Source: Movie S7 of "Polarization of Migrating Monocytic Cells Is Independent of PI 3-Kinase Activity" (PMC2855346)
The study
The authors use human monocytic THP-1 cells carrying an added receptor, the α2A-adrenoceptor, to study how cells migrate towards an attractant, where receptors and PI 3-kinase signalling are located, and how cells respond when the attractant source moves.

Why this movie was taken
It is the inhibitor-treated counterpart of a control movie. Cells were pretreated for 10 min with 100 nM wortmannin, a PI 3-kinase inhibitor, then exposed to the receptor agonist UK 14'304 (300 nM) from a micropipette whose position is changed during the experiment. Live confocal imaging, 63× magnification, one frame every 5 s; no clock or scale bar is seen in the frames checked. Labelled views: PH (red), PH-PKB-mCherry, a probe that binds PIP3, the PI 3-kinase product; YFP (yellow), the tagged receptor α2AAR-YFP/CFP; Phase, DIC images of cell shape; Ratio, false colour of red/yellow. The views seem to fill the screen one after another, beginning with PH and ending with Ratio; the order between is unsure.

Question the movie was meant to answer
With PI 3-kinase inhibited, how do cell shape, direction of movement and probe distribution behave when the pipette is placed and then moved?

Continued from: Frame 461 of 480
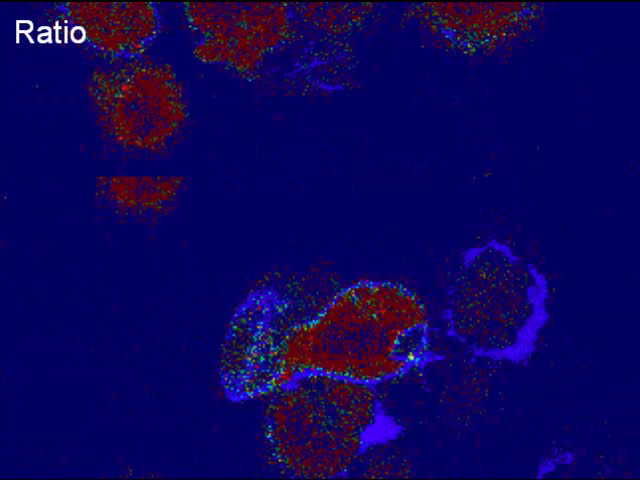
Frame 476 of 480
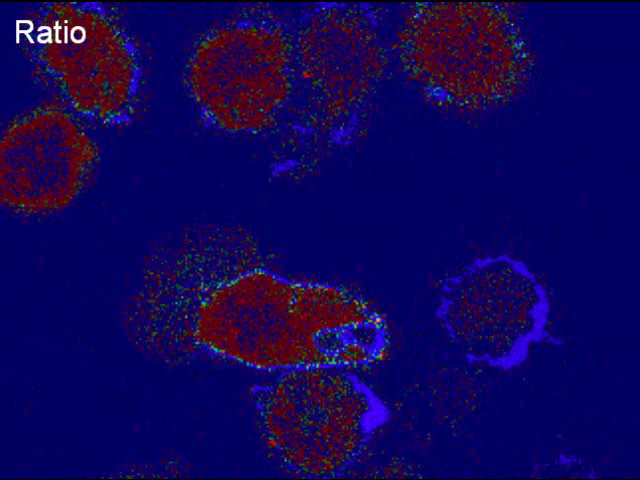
The middle cell turns its new front into net movement despite wortmannin, and its fresh leading edge still shows no PIP3-like probe enrichment. Probe-filled cytoplasm first floods the lobe within about 20 s, joining it to the body. The rear then draws in and the gap to the right-hand cell widens, probably through myosin contraction, while the main front nearly stalls before edging forward.

Ahead of it, the faint skirt gains a thin receptor-dominated arc that broadens in about 10 s, then becomes a diffuse mix of receptor and probe. Receptor-bearing membrane thus precedes cytosol, the opposite of a PH-PKB-mCherry crescent, though weak PIP3 could be hidden by abundant receptor.

The rear ring becomes two receptor-lined compartments with some probe-filled cytoplasm between them, favouring adjoining macropinosomes over one folded ring. Scattered mixed pixels at the rear margin are too sparse to indicate PIP3.

The left cell's knot flattens without a matching new front, so re-steering remains clearest in one cell.

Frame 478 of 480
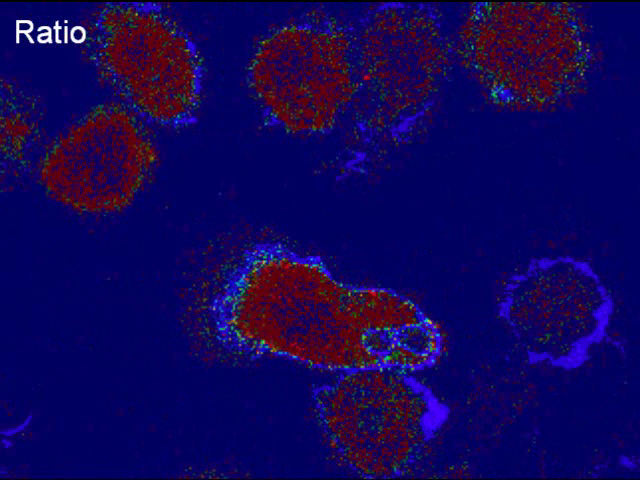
The middle cell resumes its advance on the pipette side after its main front had nearly stalled, still without a PH-PKB-mCherry crescent at the edge. Measured against its neighbours, which all share the field movement, its probe-filled front pushes into the skirt while the rear draws in much less, so the cell elongates and begins to show a waist.

Where the skirt borders the body, it changes from a sparse mix to a thick receptor-dominated band, and beyond it only scattered probe pixels remain. This membrane has probably ruffled or come into the optical section, with cytoplasm following behind it. The advance appears within about one recording step, so some is probably a focus change, although neighbours keep similar sizes. Weak PIP3 could still be hidden by the abundant receptor.

Both receptor-lined compartments persist at the rear and look more separate, supporting adjoining macropinosomes. The neighbour touching the middle cell keeps its receptor-rich knot away from the pipette side, so re-steering remains uneven.

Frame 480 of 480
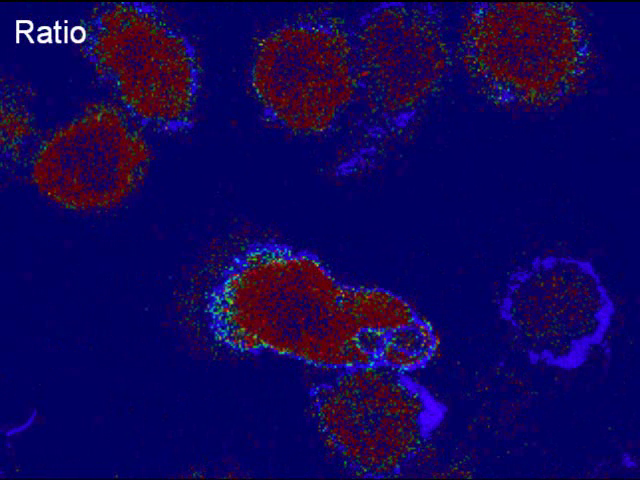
In its last steps the middle cell fills its new lamella on the pipette side, while the outer edge advances little and the rear moves in only slightly. The thick receptor-dominated front band becomes a patchwork of receptor and PH-PKB-mCherry, with most probe next to the body and a mostly receptor-rich outer border. Cytosol entering the ruffled membrane fits this better than PIP3 recruitment, which should favour the plasma membrane, though weak binding or a focus change cannot be excluded. The two rear compartments shift forward with the cell and remain separate, as macropinosomes would.

The touching neighbour keeps its receptor-rich knot and builds no matching front. The tapered cell's detached patch now almost reaches its body, again suggesting the tip of a protrusion.

Overall, wortmannin-treated cells polarised, and at least one re-steered, without a visible PIP3-marked front. This favours a PIP3-independent route, but residual PI 3-kinase activity remains possible, and this movie alone cannot show whether the inhibitor made re-steering slower or less uniform.

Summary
THP-1 cells sense UK 14'304 through a Gi-coupled receptor, which normally activates PI 3-kinase and actin; wortmannin should block the PIP3 step. The four views replay one sequence, timed by the DIC clock. At 00:00 most cells are rounded, with PH-PKB-mCherry cytosolic and receptor around the rim. Small folds face the gap from 00:35, before the pipette enters it at 01:05–01:30; by 02:25 receptor-bearing folds converge on the tip, probably through PIP3-independent or wortmannin-resistant Rac activation. Around 03:05 the pipette is swept through the chain, physically displacing two cells. By 03:20 the source lies across the chain, yet old fronts persist; they shrink by 03:50, and the chain cells are compact by 04:20, when the middle cell's first fold shows on the new side. A broad lobe is seen there from 04:40, revealed partly by a focus change. By 05:20 cytoplasm has filled it, and its rear draws in, probably by myosin contraction. The touching neighbour builds no matching front. Probe follows cytoplasm throughout, without a membrane crescent.

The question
The movie answers most of it. Wortmannin-treated cells still ruffle, elongate and point toward the first source (frames 253–301). After the pipette moves, the middle cell reverses, and its body shifts that way (frames 91–116, 211–236, 331–361). A second cell, beyond the pipette, also extends a fold toward it, but its earlier polarity was out of view. The touching neighbour keeps its receptor-rich knot facing the old site (frames 221, 480). At the middle cell's new front, probe at receptor-marked membrane is only 0.5–0.85 of the cytosolic level; in the untreated control (Movie S6) it is 2.0–2.3 times cytosol before reversal and 2.7–4.4 times during it. This supports polarity without PIP3 enrichment. The middle cell expresses far more probe than the control cell, so weak PIP3 could be masked, and residual kinase is possible. The control cell also builds its new front within about a minute of the pipette reaching the new side, but source distances differ and each movie shows one clear reversal, so speed and accuracy cannot be ranked. Other work finds both outcomes: neutrophils and Dictyostelium can polarise and chemotax without PI 3-kinase activity [PMC2518103], while wortmannin reduces neutrophil migration to CXCL8 in collagen gels [PMC4320071].

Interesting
First, the middle cell extinguishes its old front and rounds up before building the opposite one, instead of turning. The control cell also becomes rounder and starts a new front away from the old, but there probe-rich membrane remains at the old end while the new one grows. PIP3 may therefore help two fronts coexist during the switch. I am confident of the sequence, not the cause. Imaging Rac activity with a fluorescent agonist tracer, with and without wortmannin, would test this.

Second, a receptor-lined ring forms at the old front, survives the reversal and becomes two compartments at the rear. In macrophages, PI 3-kinase inhibitors leave ruffling intact but block closure of macropinocytic cups [PMC4179697], so these may be unclosed cups or deep infoldings rather than sealed macropinosomes. Confidence is moderate. Fluid-phase dextran, washed out before imaging, and z-stacks would discriminate.

Third, the touching neighbour keeps its knot away from the new source. Contact, or local agonist depletion, might block its reversal. This is a low-confidence guess from one cell, since the passing pipette also disturbed this group. Comparing isolated and touching cells in controlled gradients, without touching them, would test it.

